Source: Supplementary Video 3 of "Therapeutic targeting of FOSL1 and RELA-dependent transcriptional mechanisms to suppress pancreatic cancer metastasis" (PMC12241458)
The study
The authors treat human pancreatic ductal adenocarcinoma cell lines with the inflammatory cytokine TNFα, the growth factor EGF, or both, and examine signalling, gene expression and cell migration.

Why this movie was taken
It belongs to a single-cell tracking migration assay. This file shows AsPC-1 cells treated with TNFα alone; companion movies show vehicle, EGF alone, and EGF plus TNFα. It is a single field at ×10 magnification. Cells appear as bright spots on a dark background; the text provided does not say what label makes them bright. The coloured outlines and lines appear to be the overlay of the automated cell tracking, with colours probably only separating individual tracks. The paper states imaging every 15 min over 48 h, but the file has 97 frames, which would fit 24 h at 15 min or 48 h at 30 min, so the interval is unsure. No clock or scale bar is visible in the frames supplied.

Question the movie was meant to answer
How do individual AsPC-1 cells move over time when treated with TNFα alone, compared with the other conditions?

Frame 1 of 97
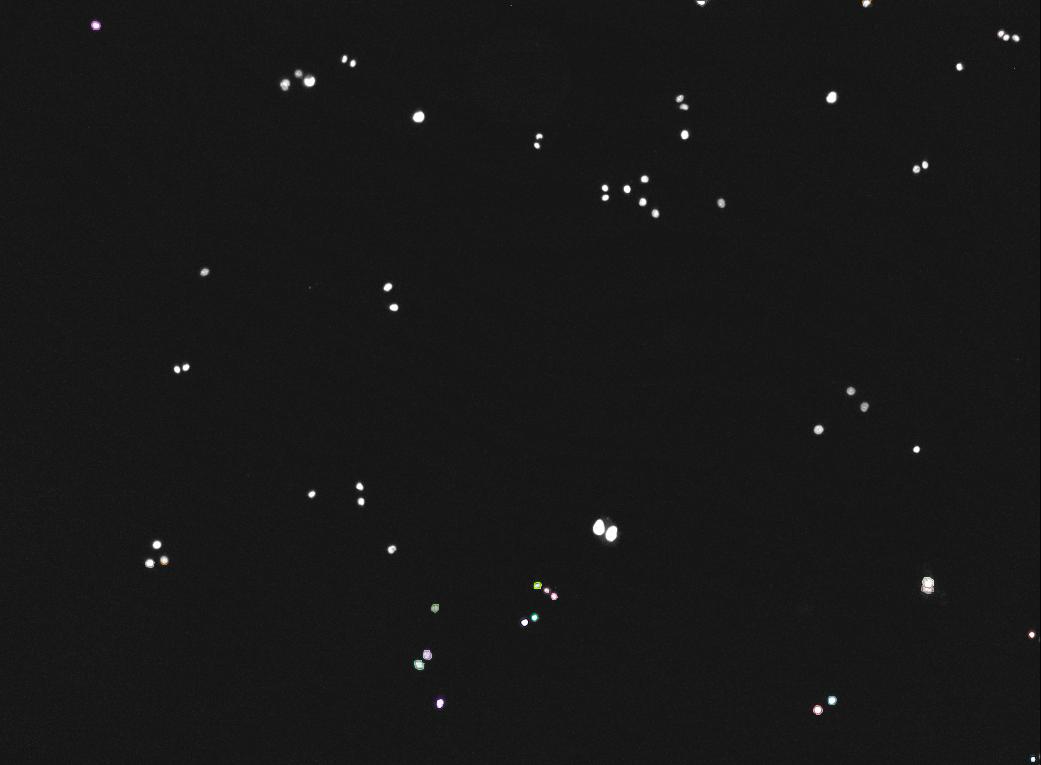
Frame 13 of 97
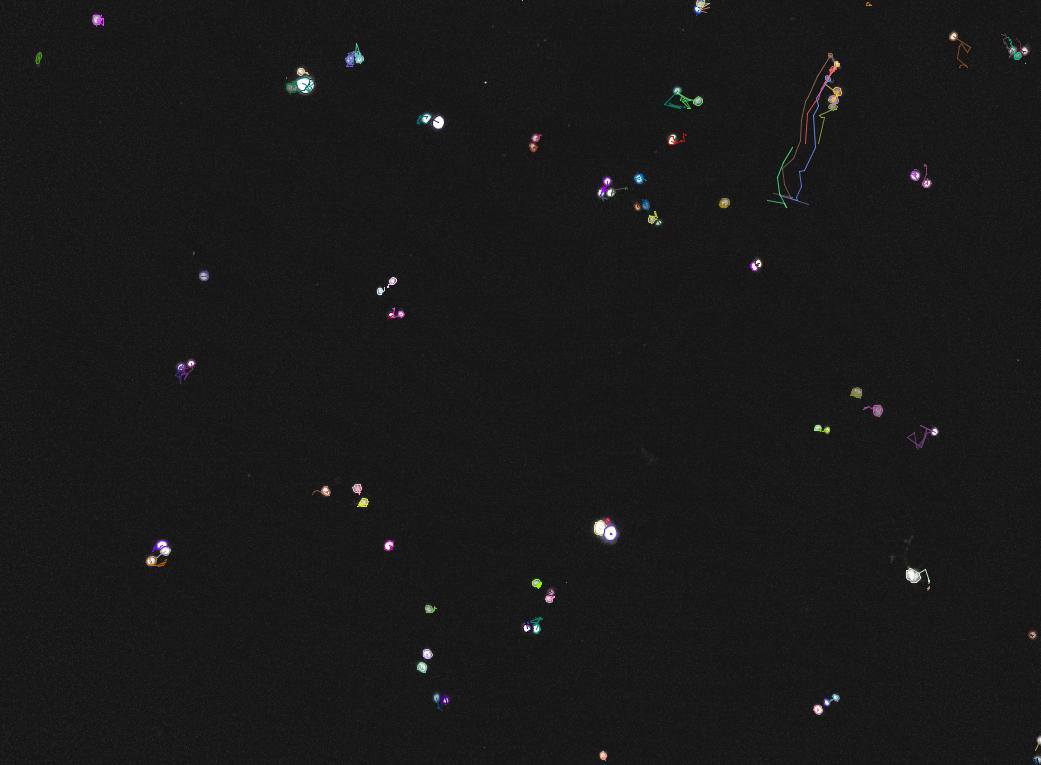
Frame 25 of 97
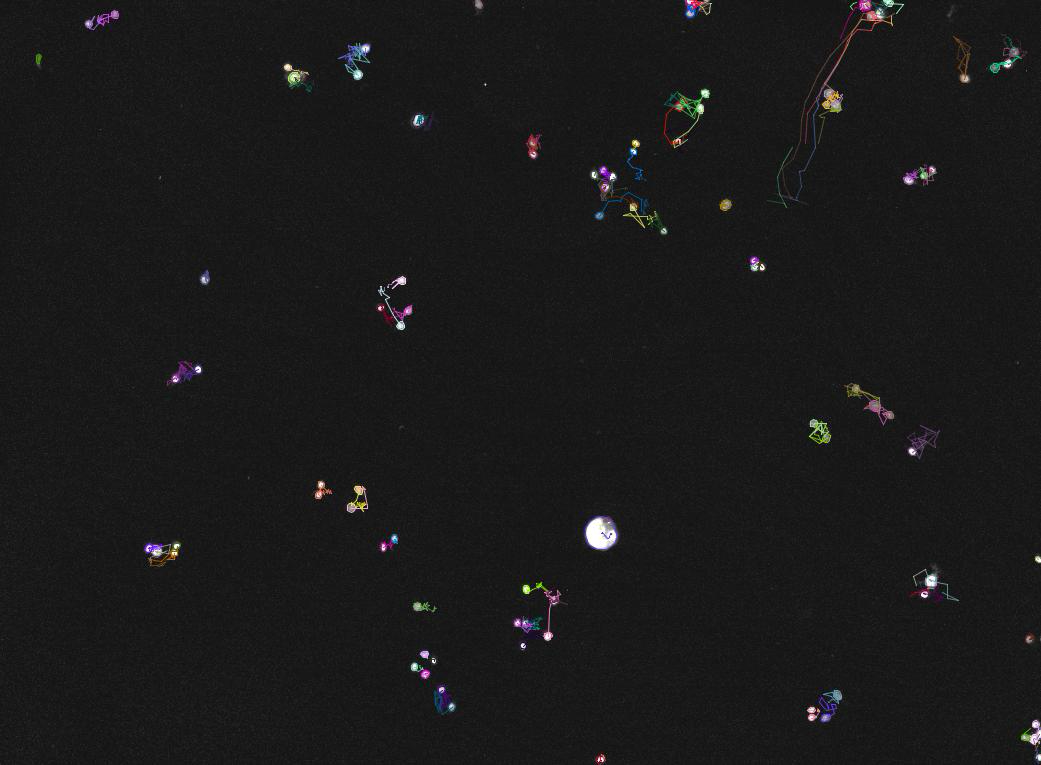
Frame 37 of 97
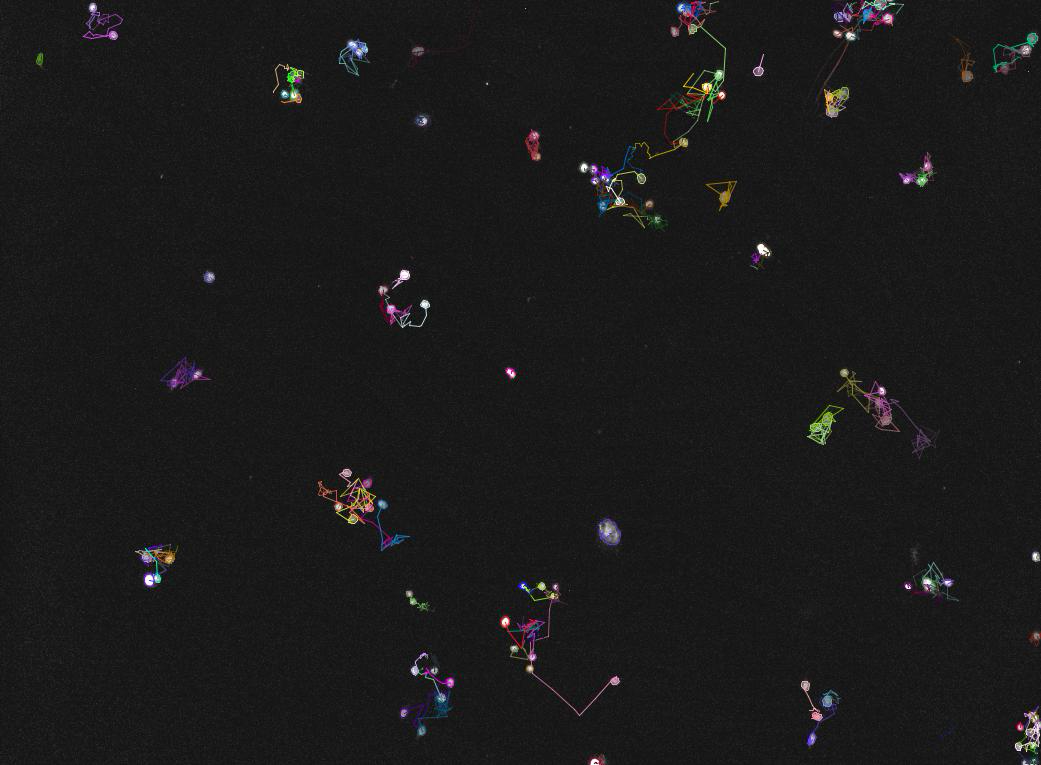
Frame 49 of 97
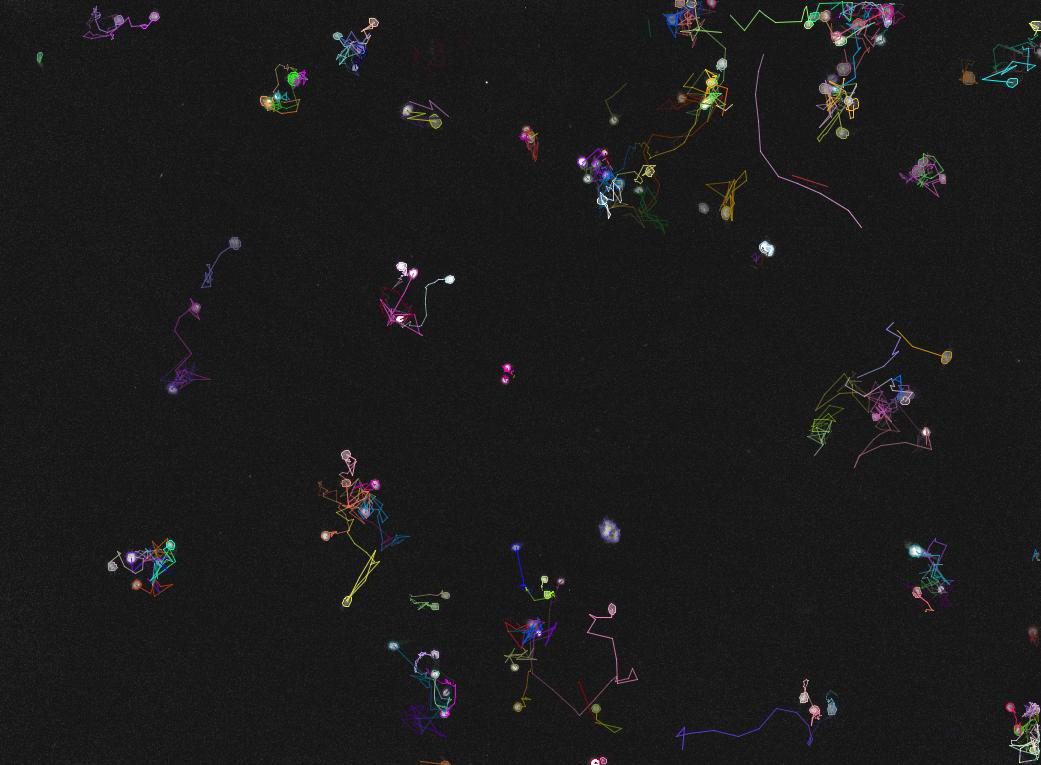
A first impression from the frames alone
Motility under TNFα alone rises late and is still rising at the end. Measurements already in the notes put the median step of isolated nuclei at about 0.4 nuclear diameters per frame in frames 1-25, then 0.9, 1.1 and 1.4 in later quarters. The vehicle field stayed near 0.3 and EGF alone reached only 0.5. A ramp with no plateau does not look like the rapid response expected from direct cytoskeletal signalling. It fits a slowly built programme such as NF-κB-driven gene expression, matrix remodelling or a secreted factor that accumulates. EGF alone is weak here, so TNFα acting only by inducing EGFR ligands is a less obvious explanation, although ligand dose and duration could differ. The data are single fields with an unsure frame interval.

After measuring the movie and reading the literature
TNFα makes pancreatic cancer cells move gradually
In one field of AsPC-1 pancreatic cancer cells given TNFα, nuclei barely move at first and then speed up through the movie, while the single fields given vehicle or EGF alone do not show a comparable rise.

What is missing comes first. This is one field of AsPC-1 cells under TNFα, with no replicate and no washout, inhibitor or conditioned-medium movie, so the cause of the change is untested.

What is seen is clear. Nuclei detected afresh without the overlay lines move little at first and then more and more. For isolated nuclei the median step rises through the quarters from 2.1 to 5.5, 13.6 and 17.2 pixels, against a nuclear width of about 11-12. With every nucleus included, isolated or not, it rises from 3.1 to 9.2 while vehicle stays at 2.2-2.4 and EGF goes from 2.9 to 4.3. Selection of cells that left clusters therefore exaggerates the ramp but does not create it. In tracks of at least 12 steps, 17 of 22 are faster in their second half under TNFα, against 9 of 22 in vehicle and 12 of 19 in EGF. Drift, object size, brightness and crowding do not account for it.

The first reader's wording needs narrowing. The rise is gradual and begins in the first quarter. It continues in the second half, but straight, bent and sigmoid curves fit equally well, so the lack of a plateau proves nothing about mechanism.

Several results go against a broad claim. The TNFα/EGF AsPC-1 movie ramps across its population but not within tracks (16 of 26, ratio 1.03), and L3.6pl cells under TNFα do not clearly ramp (8 of 15). EGF cells are, if anything, slightly more mobile than TNFα cells in the first quarter. I also tested whether cells switch on one by one: 4 of 20 slow tracks became fast, 0 of 31 in vehicle, but by eye only one is a clean first start. That idea remains a lead.

The source paper reports the average: TNFα well above EGF and vehicle. The figures of this assay that I opened, including S2 and S3, show mean speeds only. Inhibitor, knockdown and RELA-mutant results make a gene-expression programme likely, yet the loss-of-function tests used the combined treatment and one RELA siRNA had no significant effect. Secreted IL-1, matrix change and loss of adhesion fit equally well. Weak EGF argues that EGFR ligands are not sufficient, not that they are unneeded. Step sizes suggest 30-minute frames over 48 hours, an inference.

TNFα-driven migration through induced genes is already known. What remains new is a modest time course in one field.

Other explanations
1. Mislinking with density. AGAINST: vehicle and EGF fields end denser (266 and 308 vs 207 nuclei) and stay flat or nearly so; long tracks rise within themselves. FOR: late losses and 12% entry. As sole cause 0.05.
2. Selection: late isolated nuclei are cells that left clusters. FOR: the ramp is stronger in isolated nuclei (2.1 to 17.2 px) than in all nuclei (3.1 to 9.2). AGAINST: within-track rise in 17 of 22. As sole cause 0.1; contributor likely.
3. Recovery from seeding or dye. AGAINST: no ramp in vehicle. 0.05.
4. Field or well effect, n=1. FOR: L3.6pl TNFα does not clearly repeat; AsPC-1 TNFα/EGF has no within-track rise. AGAINST: AsPC-1 TNFα/EGF population ramp. 0.2.
5. Autocrine EGFR ligand. AGAINST: EGF alone weak at 10 ng/ml. Permissive role untested. 0.15.
6. Autocrine IL-1. IL1A and IL1B rise with TNFα alone (S2H). Untested as a cause of speed. 0.25 as contributor.
7. Progressive loss of cell-cell adhesion. Fits dispersal; no junction label. 0.4 as a downstream step, compatible with transcription.
8. Bright rounded or dead objects. One of four accelerating tracks is a bright body with debris, but the small-area filter keeps the ramp. 0.05.

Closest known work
Nearest opened: PMC12241458 (source): same cells, treatment and movies; reports mean speed and NF-κB/AP-1 dependence. Left as new: only the time course within the TNFα movie.
PMC3365005 (opened at passages): TNFα alone raises wound migration of A549 lung carcinoma and changes gene expression, Claudin-1-dependent. Same idea of TNFα migration through induced genes; other cell type, wound assay, no single-cell speed against time in the passages read.
Not opened, abstract or opening only: PMC5623908 (TNFα-YAP/p65-HK2 in breast cancer migration); PMC8151031 and PMC5805513 (macrophages/TNFα and EMT); PMC3435317 (HGF/SF-induced motility over time).
Eight searches (24, 25, 27, 28, 31, 32, 35, 36) showed no single-cell speed ramp under TNFα in PDAC cells; the search covers titles and abstracts only.

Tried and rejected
First detection script returned nothing and one import failed. Drift, area, brightness, random entry and density tested as causes and not supported. Plateau against continued rise not decidable. 'Rises late' changed to gradual. Corrections to my first version: in frames 85-97, 4 of 29 segments (not 7) are below 6 px, 7 of 29 are below 8 px, and 14 of 29 are above 16 px. The claim of switch-like recruitment and a residual non-responding subset was cut back after the within-track, mixture and by-eye tests. The AsPC-1 TNFα/EGF movie has another size and length and possibly another interval, so ramps cannot be compared in hours.

